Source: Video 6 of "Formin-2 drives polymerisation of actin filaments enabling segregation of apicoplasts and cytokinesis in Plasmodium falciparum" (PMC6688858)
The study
The authors express a fluorescent actin-binding chromobody in living Plasmodium falciparum, and in the related parasite Toxoplasma gondii, to see where filamentous actin (F-actin) is, how it moves, and which proteins control it.

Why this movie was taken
After entering a red blood cell, the young parasite loses its ovoid shape, becomes amoeboid and can switch between various shapes, including multi-lobed ones, possibly through its cytoskeleton. Here trophozoites are treated with cytochalasin-D, a drug that destabilises F-actin (in the text, 1 µM for 30 min; whether filming began after this time is not stated for this movie). Green is most likely the chromobody fused to Emerald (CB-EME), which binds F-actin; unbound chromobody can also give signal. Single panel, live fluorescence microscopy, no brightfield channel. The printed clock runs from 0 to 120 sec, about 1 s per distinct image; many frames are repeats. No scale bar is visible or stated. The exact parasite line is not stated.

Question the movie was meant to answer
What shapes do trophozoites have in the presence of cytochalasin-D, and do these shapes depend on F-actin?

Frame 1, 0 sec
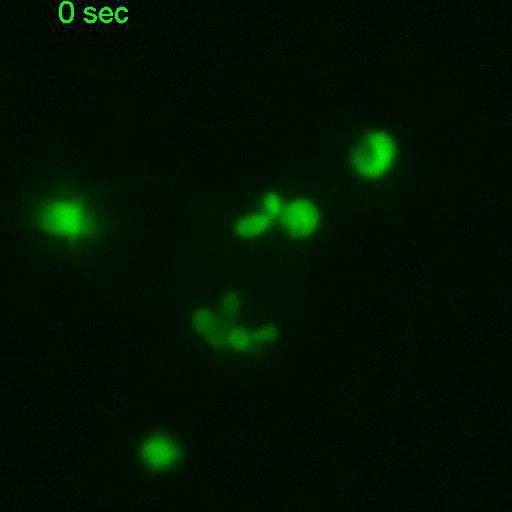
Each glowing body is the cytoplasm of a *Plasmodium falciparum* trophozoite, a feeding stage that lives in a vacuole inside a red blood cell; the host cells are unlabelled and unseen. After invasion, the parasite is known to dismantle the inner membrane complex that stiffened the merozoite, leaving a pliable cell that can spread into lobes while it takes up and digests haemoglobin. F-actin beneath its membrane could push out, hold or retract those lobes. Cytochalasin-D caps filament barbed ends and blocks subunit addition there, so the test is whether lobed shapes survive, and still change, when F-actin is destabilised.

At the start of filming, the population is mixed. Some parasites are compact and rounded, while a dimmer one extends about four lobes joined by thinner, fainter cytoplasm. Next to it, two lobes meet a rounder body at a narrow junction, either one parasite or two touching. Lobes are therefore present in the drug, but one image cannot say whether they formed before treatment or can still move. The chromobody looks diffuse, without distinct filaments, which fits mostly unbound probe, though blur could hide fine F-actin. The dark notch in one rounded parasite is probably an organelle that excludes the probe, perhaps the food vacuole.

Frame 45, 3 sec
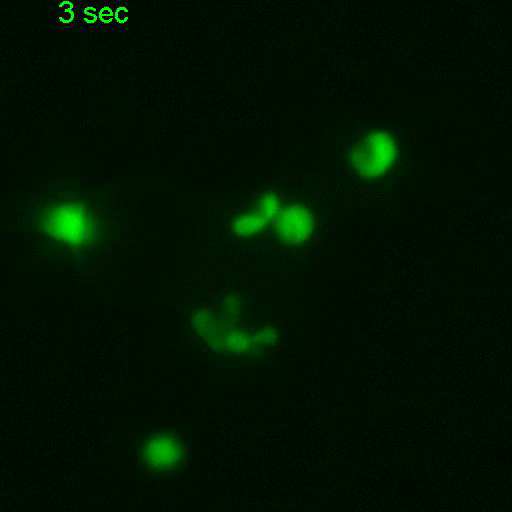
The lobed parasites keep their forms over these three seconds. The dim trophozoite retains all four lobes and their faint connecting cytoplasm, with no clear extension, retraction or new lobe. This shows only that the shape persists briefly in cytochalasin-D. Its maintenance may not need continuous barbed-end growth, but some F-actin could survive, and three seconds is short for remodelling.

In the neighbouring group, the rounded body swings by about a quarter of its width around the junction, while the two smaller lobes shift less and keep their V-shaped arrangement. The round body holds its outline as it moves, so this looks more like passive pivoting, probably from thermal motion or host-cell wobble, than actin-driven protrusion. It could be a separate parasite or a lobe on a flexible neck; the movement does not decide between them. Other compact parasites shift by different amounts, which argues against stage drift alone. The chromobody remains diffuse, with no resolved filaments.

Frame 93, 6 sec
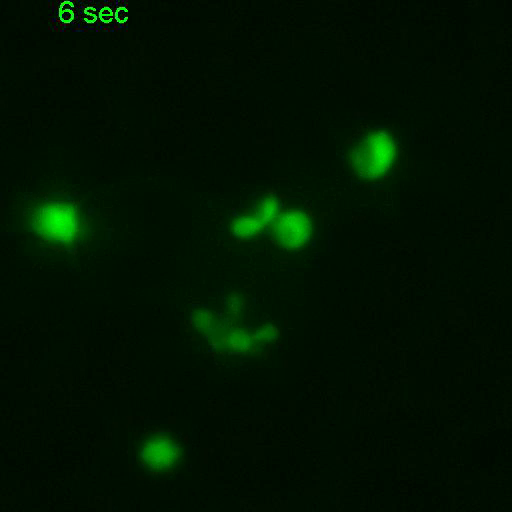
The four-lobed trophozoite still holds its form in cytochalasin-D. All four lobes and their faint bridges remain, and two lobes only tilt slightly relative to the body. That suggests flexible cytoplasm being jostled rather than lobes growing or retracting, although slow remodelling would not show in six seconds.

The brightest compact parasite moves steadily away from the lobed ones by about a third of its width, while the lobed trophozoite stays almost in place. Trophozoites are not known to glide, so its host red cell is probably drifting or rolling and carrying it along. Its tapered outline becomes squarer on the way, which could be a turn showing another face or real deformation; its blur prevents a choice.

The rounded body beside the paired lobes again shifts without losing its outline, supporting passive pivoting, and a shallow probe-poor patch starts to show at its edge. The deeper notch in the isolated rounded parasite softens at its margin but keeps its depth, still a little over 40 per cent of the signal on the opposite side. The structure that excludes the probe is therefore still in place.

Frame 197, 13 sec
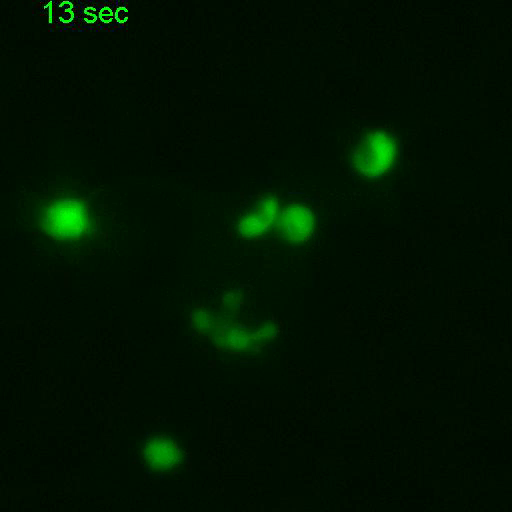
The lobed trophozoites still hold their overall form in cytochalasin-D, now for 13 seconds. All four lobes of the dim parasite keep their faint connections while its uppermost lobe tilts and wavers, as expected of pliable cytoplasm being jostled. The paired lobes swing closer to a straight line, then fold back into a tighter V, with no new lobe and no sustained retraction. This reversible bending suggests a flexible junction; thermal motion or host-cell wobble probably drives it, although residual F-actin cannot be excluded.

The brightest parasite moves back toward the lobed ones by about a quarter of its width, mostly after the first few seconds. My earlier idea of drift or rolling therefore needs softening: rocking of a loosely settled host cell fits this reversal better.

The notch in the isolated rounded parasite keeps its depth and place, as an organelle or pocket inside a parasite that is not turning would. The rounded body beside the pair shows its own probe-poor patch most clearly at about 9 to 11 seconds. The probe remains diffuse, with no resolved filaments.

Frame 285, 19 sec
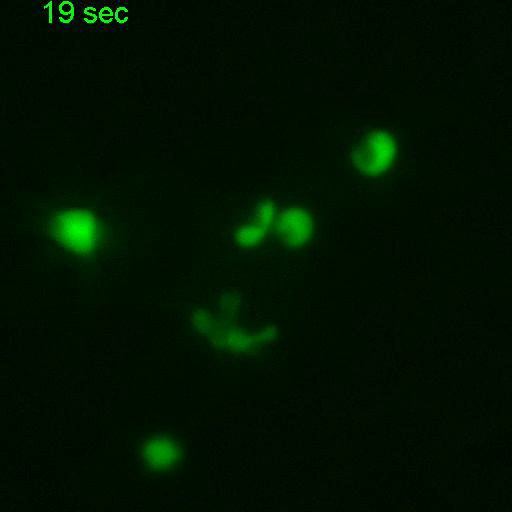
The four-lobed trophozoite keeps its architecture in cytochalasin-D through 19 seconds, and its lobes still flex. The cytoplasm joining the uppermost lobe to the body looks more continuous while the lobe itself is dimmer, and the lobe on the opposite arm looks slimmer. Tilting through the focal plane could explain both, so I would not call this cytoplasmic flow or retraction.

The paired lobes open slightly, mainly after 17 seconds, still joined. As they do so, the pair and the rounded body beside it begin to turn in the same direction by about ten degrees. The rounded body's probe-poor patch deepens into a notch like that of the isolated rounded trophozoite. If this is also an organelle, perhaps the food vacuole, it makes a separate parasite somewhat more likely than a lobe on a neck.

The brightest parasite moves further toward the lobed ones, fastest in the last two seconds, and becomes tapered again. A rocking host cell could turn it this way, though reversible deformation remains possible. The chromobody still resolves no filaments.

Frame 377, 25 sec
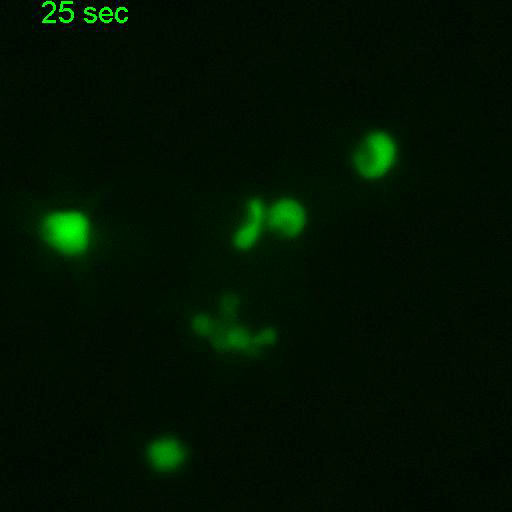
The paired lobes and their rounded neighbour turn together in cytochalasin-D, mostly between 19 and 23 seconds. The pair's long axis swings by about 20 degrees, the line joining it to the neighbour turns about 15 degrees the same way, and the neighbour's probe-poor notch follows by about 25 degrees. A shared carrier, such as one host red cell or two adhering ones, would turn both bodies at once without F-actin. During the turn the pair's V also opens into an almost straight, slightly curved body, with the junction intact and no new lobe. Some of this may be the same pair seen from another angle, although slow shape change driven by surviving filaments remains possible. A thin dark gap keeps the neighbour apart, so a separate parasite now seems more likely.

The four-lobed trophozoite keeps its lobes. One side lobe rounds up as its bridge fades, while the opposite lobe regains width, supporting my earlier reading of tilt rather than retraction.

The brightest parasite drifts back and looks squarer again; this repeated pairing of position and outline fits a rocking host cell. The chromobody remains diffuse.

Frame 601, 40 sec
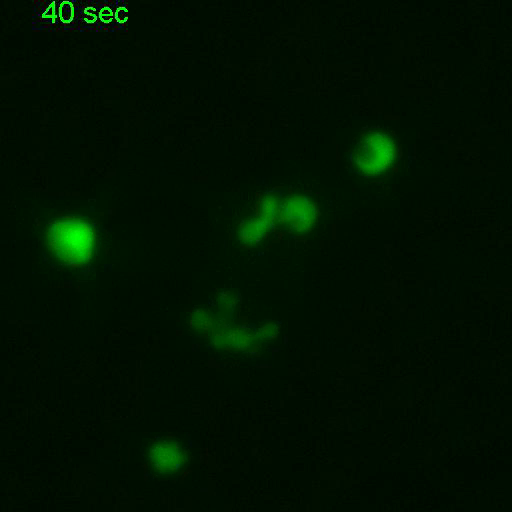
The lobed trophozoites keep flexing without gaining or losing a major lobe, now through 40 seconds in cytochalasin-D. The paired lobes stay joined, but their curved body tilts and, mostly after 32 seconds, looks like a dumbbell, with a plumper far lobe and a clearer waist. Cytoplasm could have shifted between the lobes, but a turn showing a broader face is equally possible. The notched neighbour travels with the pair by about a quarter of its own width and the narrow gap stays, as expected of two parasites in one host cell or in two adhering cells.

In the four-lobed trophozoite, the central cytoplasm gradually becomes a more even bar as a small bulge beside it brightens. This could be local redistribution or tilt; it is too faint to call a new lobe.

The brightest parasite moves mainly after 35 seconds and becomes rounder, without fully regaining its tapered form. The link I drew between position and outline is therefore looser, leaving room for mild deformation. The chromobody still resolves no filaments.

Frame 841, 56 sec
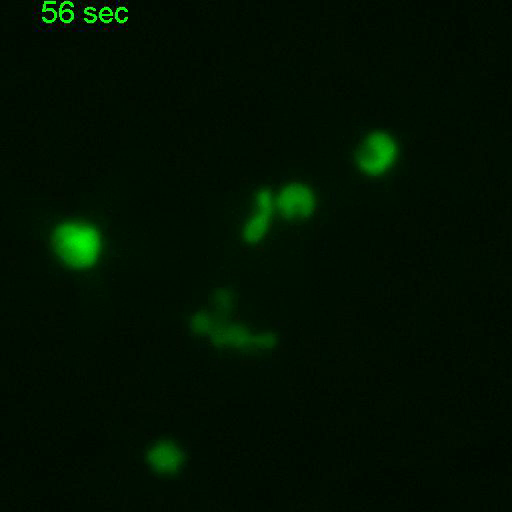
The lobed trophozoites still bend at their junctions in cytochalasin-D, and at 56 seconds neither has clearly lost a lobe. In the four-lobed parasite, one side lobe swings down between about 44 and 52 seconds, from an angled arm until it lies almost in line with the central cytoplasm, and stays there. The whole lobe pivots on its bridge without growing, so a flexible link moved by thermal jostling or host-cell wobble explains it without F-actin assembly. The small bulge at the other end of the central bar stands out as a separate bead at about 44 seconds, then merges back into the bar by 52 seconds. That suggests brief cytoplasmic rearrangement or tilt, not a new lobe. The uppermost lobe fades but remains, probably through tilt or bleaching.

The paired lobes turn more upright, mostly after 50 seconds, and the far lobe becomes slimmer. That reverses its earlier plumpness and favours turning over lasting cytoplasmic flow. The notched neighbour turns the same way, but its notch moves further around its edge, by about 35 degrees against about 15 for the pair. The motion therefore looks mostly shared, with perhaps some rolling of the neighbour itself, and the clearer gap still favours two parasites.

The brightest parasite shifts slightly toward the lobed ones and stays blunt. The chromobody still resolves no filaments.

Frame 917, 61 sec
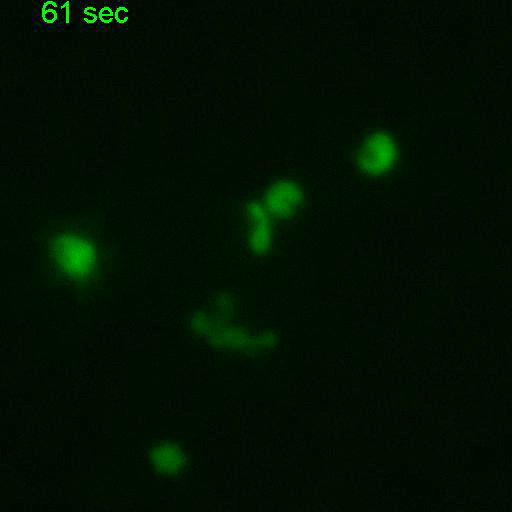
The paired lobes and their notched neighbour turn together again in cytochalasin-D, further and faster than before, which points to a shared carrier, probably one rolling host red cell or two adhering ones. Mostly after 59 seconds, the pair swings about 25 degrees to just past upright. The line to its neighbour turns by a similar angle, and the neighbour's probe-poor notch moves about 30 degrees, from the underside to the side, as the gap between them narrows. Since all three turn in one sense, the group behaves nearly as one rigid body. The pair keeps its waist and both lobes, so the turn itself needs no F-actin assembly.

The brightest parasite shifts by about a third of its width and narrows toward one end, while a haze spreads around it. It loses about a quarter of its signal within roughly four seconds, when the other parasites lose only a few per cent, so bleaching cannot explain the step. Tilt or movement out of focus explains this better than protrusion or filament loss, but mild deformation remains possible. The four-lobed trophozoite keeps its architecture, with only slight tilting of one side lobe, and the chromobody still resolves no filaments.

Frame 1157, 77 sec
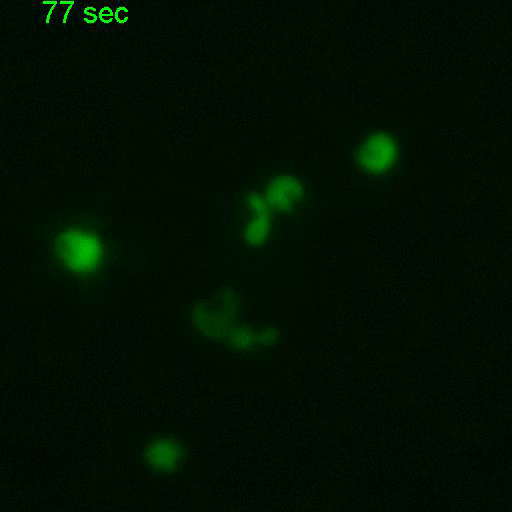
The four-lobed trophozoite now undergoes its clearest rearrangement so far in cytochalasin-D. Gradually, and mostly after 71 seconds, the cytoplasm at the base of the side lobe and uppermost lobe fills in, joining them as one broad, faint cup. The central bar meanwhile shortens to a compact knot, still linked to the opposite lobe by a thin bridge. The lobe tips barely shift, so whole-body turning alone explains this poorly. Cytoplasm has probably spread locally into a thinner sheet, although part of the cell folding through focus could look similar. If the deformation is real, the parasite stays pliable in the drug, but residual F-actin, other cytoskeleton or host-cell forces could drive it.

The paired lobes bend at a sharper waist early on and remain joined, while their neighbour keeps its notch. The isolated rounded parasite behaves differently: its probe-poor notch, deep and steady for most of the first minute, is slowly becoming shallower while the cell stays in place. The organelle or pocket there is probably turning beneath brighter cytoplasm or leaving the focal plane.

The brightest parasite becomes rounder and sharper as its haze recedes, supporting defocus in my last note, and one side of it now looks poorer in probe. The chromobody still resolves no filaments.

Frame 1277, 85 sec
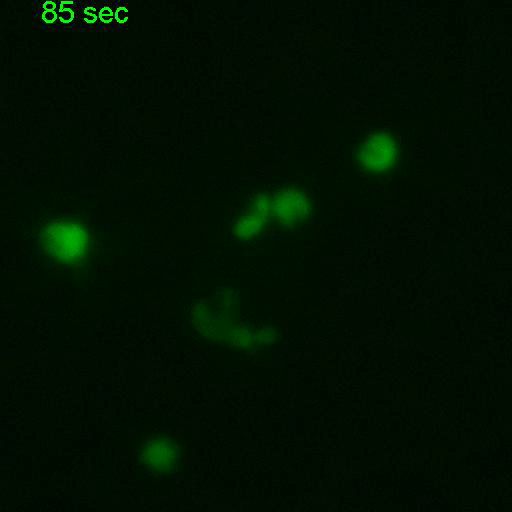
The pair of lobes and its notched neighbour now turn together almost as one rigid unit in cytochalasin-D. The neighbour swings down while the pair's far lobe swings the opposite way, both by roughly 30 degrees, gradually at first and further in the last two seconds. The neighbour's probe-poor notch moves around in the same sense, from its side toward its underside. This strengthens the case for a shared rolling carrier, probably the host red cell, with no need for F-actin assembly. The pair's waist also straightens slightly, so some flexing accompanies the turn.

In the four-lobed trophozoite, the cup first becomes fuller. At about 81 seconds a dark cleft almost separates it from the central knot, with only a thin link left. By 85 seconds the cup partly reopens: the cytoplasm between the side and uppermost lobes thins, and the base merges again with the knot, while all lobes remain. This quick reversal suits reversible flexing or tilt better than lasting cytoplasmic spreading, so I was too firm about spreading in my last note. Narrow links between the limbs of amoeboid parasites, some under 100 nm wide, are known from electron microscopy (PMC12116788), so a near-break in the signal need not mean the cell has divided.

The brightest parasite drifts away by about a third of its width, staying compact. The chromobody still resolves no filaments.

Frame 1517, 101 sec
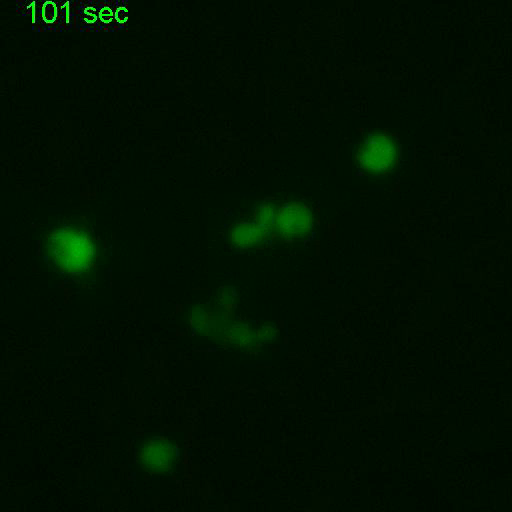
The pair of lobes and its notched neighbour rock together in cytochalasin-D. Within two seconds the pair swings back toward upright while its neighbour rises, and both reach furthest at about 93 seconds. By 95 seconds both have swung back, and by 101 seconds they have passed their starting angle, leaving the far lobe nearly level. Such a reversal fits a loosely settled host cell wobbling, so "rolling" in my last notes was too strong. The pair also bends more sharply at its waist by the end, showing a flexible junction that stays joined without visible lobe growth.

In the four-lobed trophozoite, the space between the side and uppermost lobes clears further by 89 seconds, then partly fills again by 101 seconds. A broad, faint sheet still joins the side lobe to the central knot, where a narrower, brighter bar lay before the cup formed. The cup has therefore only partly reversed. Repeated filling and clearing suits flexing or tilt, while the lasting sheet leaves room for some real spreading of cytoplasm.

The isolated rounded parasite almost loses its deep notch, mostly between 85 and 93 seconds, keeping only a small dent, although the cell itself stays in place. Rotation that hides the organelle, or its movement inside the cell, could do this.

The lobed architecture has now lasted 101 seconds in the drug. The chromobody resolves no filaments, but residual F-actin cannot be excluded.

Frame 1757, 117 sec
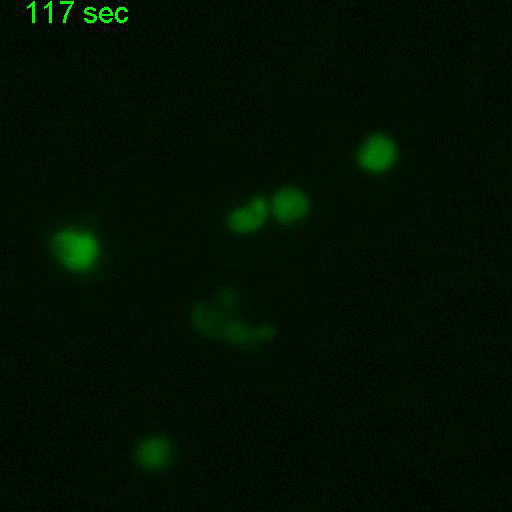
The paired lobes draw into a more compact body in cytochalasin-D. Their waist stays visible until about 109 seconds while the body as a whole slowly shortens from about 103 seconds. They then close up into an oval with a small probe-poor spot between them at 114 seconds, and by 117 seconds form a short bean with only a shallow cleft, nearly a fifth shorter than at 101 seconds. The lobes may have folded together at their flexible junction, or the parasite may have turned end-on. Either could happen without F-actin assembly, although contraction by surviving filaments cannot be excluded. A clear gap now separates the pair from its neighbour, making two parasites still more likely, and the neighbour's notch fades, probably as it rotates.

The four-lobed trophozoite fills the space between its side and uppermost lobes again, most clearly by about 113 seconds, on top of the faint sheet that remained at its base, while the bridge to the opposite lobe thickens. This repeat of the earlier change favours tilting or flexing over one-way spreading.

Multi-lobed form therefore persists for 117 seconds in the drug, but how it formed remains unseen. The chromobody still resolves no filaments.

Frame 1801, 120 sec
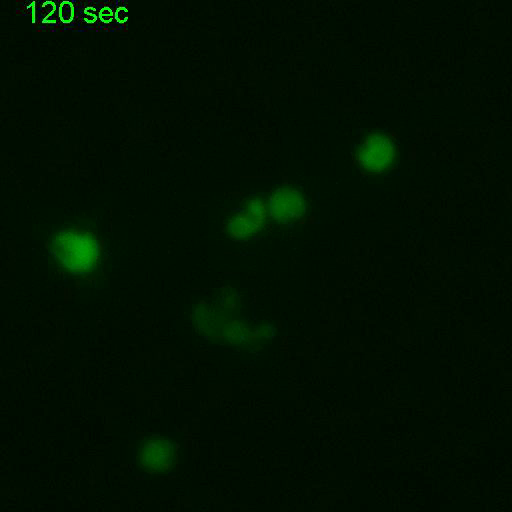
The paired lobes begin to open again in cytochalasin-D, so the compact bean of my last note was a passing fold or turn rather than lasting retraction. Over these three seconds the cleft deepens and the far lobe swings outward and rounds up, still joined to its partner by a curved bridge. This quick reversal suits a pliable parasite flexing or turning in a wobbling host cell, although force from surviving filaments cannot be excluded.

The four-lobed trophozoite keeps its broad, faint sheet and all four lobes; only the bridge to the opposite lobe thins slightly, probably by tilting.

Multi-lobed and compact trophozoites therefore coexist in the drug to 120 seconds, with no lobe clearly made or lost. Holding lobes for this time probably does not need continued barbed-end growth. Whether F-actin built them, or drives slower remodelling, stays open: their formation is unseen, no untreated parasites are shown here, and the diffuse chromobody cannot exclude short or sparse filaments.

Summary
After invasion, the *Plasmodium falciparum* trophozoite becomes a pliable cell that can spread into lobes inside its red cell. Cytochalasin-D blocks barbed-end growth of the F-actin that might shape those lobes. Here, compact and lobed parasites coexist in the drug from 0 to 120 sec. The four-lobed trophozoite keeps its architecture while its lobes and bridges flex. One side lobe swings into line by about 48 sec. The cytoplasm at the lobe bases fills into a broad cup by 77 sec, which peaks near 81 sec, opens by 89 sec and fills again by about 113 sec, while a faint sheet remains at its base. The paired lobes unfold by 25 sec, become dumbbell-like by 40 sec, close into a bean at 117 sec and reopen by 120 sec. From about 19 sec they turn with their notched neighbour nearly as one body, probably in a wobbling host cell. These reversals suit bending and turning of soft cells better than sustained protrusion. The chromobody stays diffuse, and by 120 sec most parasites have dimmed to 33 to 39 per cent of their starting signal. This is probably bleaching, so the dimming does not report actin loss.

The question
The movie answers partly. It shows the shapes clearly: rounded or blunt parasites, a two-lobed form and a multi-lobed form coexist at 0 sec, and all remain at 120 sec. Frames at 13, 56 and 85 sec show lobes bending without being lost. Holding lobes for two minutes therefore probably does not need continued barbed-end growth. An untreated lobed parasite in the paper's Video 1 likewise keeps its lobes while they pivot over about one minute, so the drug causes no obvious collapse of this form; different imaging prevents a comparison of rates.

Whether the shapes depend on F-actin is not settled, because lobe formation is unseen. In other work jasplakinolide, which affects actin dynamics, prevents the amoeboid form (PMC12116788), so building lobes could be actin-sensitive even if holding them is not. The diffuse probe is also weak evidence. Untreated parasites in Video 3 show bright strands that are absent in cytochalasin-D, which fits filament loss here, but the untreated lobed parasite in Video 1 looks smooth too. Turning through focus limits how much true shape change can be claimed.

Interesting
The paired lobes and notched neighbour turn together from about 19 sec (25, 61, 85 and 101 sec), often with a gap between them. The pair's axis, the line between the bodies and the notch rotate in the same sense. They may be two parasites in one red cell, mechanically coupled by the host. I am moderately to highly confident of the coupling and moderately of a shared cell; membrane and DNA dyes with brightfield imaging would test it.

The four-lobed parasite repeatedly fills and clears the space between two lobes (81, 89, 113 sec), and at 81 sec the cup almost separates from the central knot. This could be reversible cytoplasmic spreading, driven by host-cell forces or residual cytoskeleton, or simply tilt. My confidence in real deformation is low. Fast volume imaging with a membrane marker, compared with actin-knockout and ATP-depleted parasites, would separate these.

A deep probe-poor notch in the isolated rounded parasite holds for most of the first minute, then fills between about 56 and 93 sec while the cell stays in place; the neighbour's notch instead moves around its edge. Each is probably an organelle turning with, or within, the cell. In Videos 3 and 7 dark gaps in the same probe coincide with dark pigment in brightfield, which supports the food vacuole, though a pocket of host cytoplasm in a cup-shaped parasite is possible. My confidence is moderate. Imaging haemozoin together with a food-vacuole marker would identify it and provide a rotation landmark.

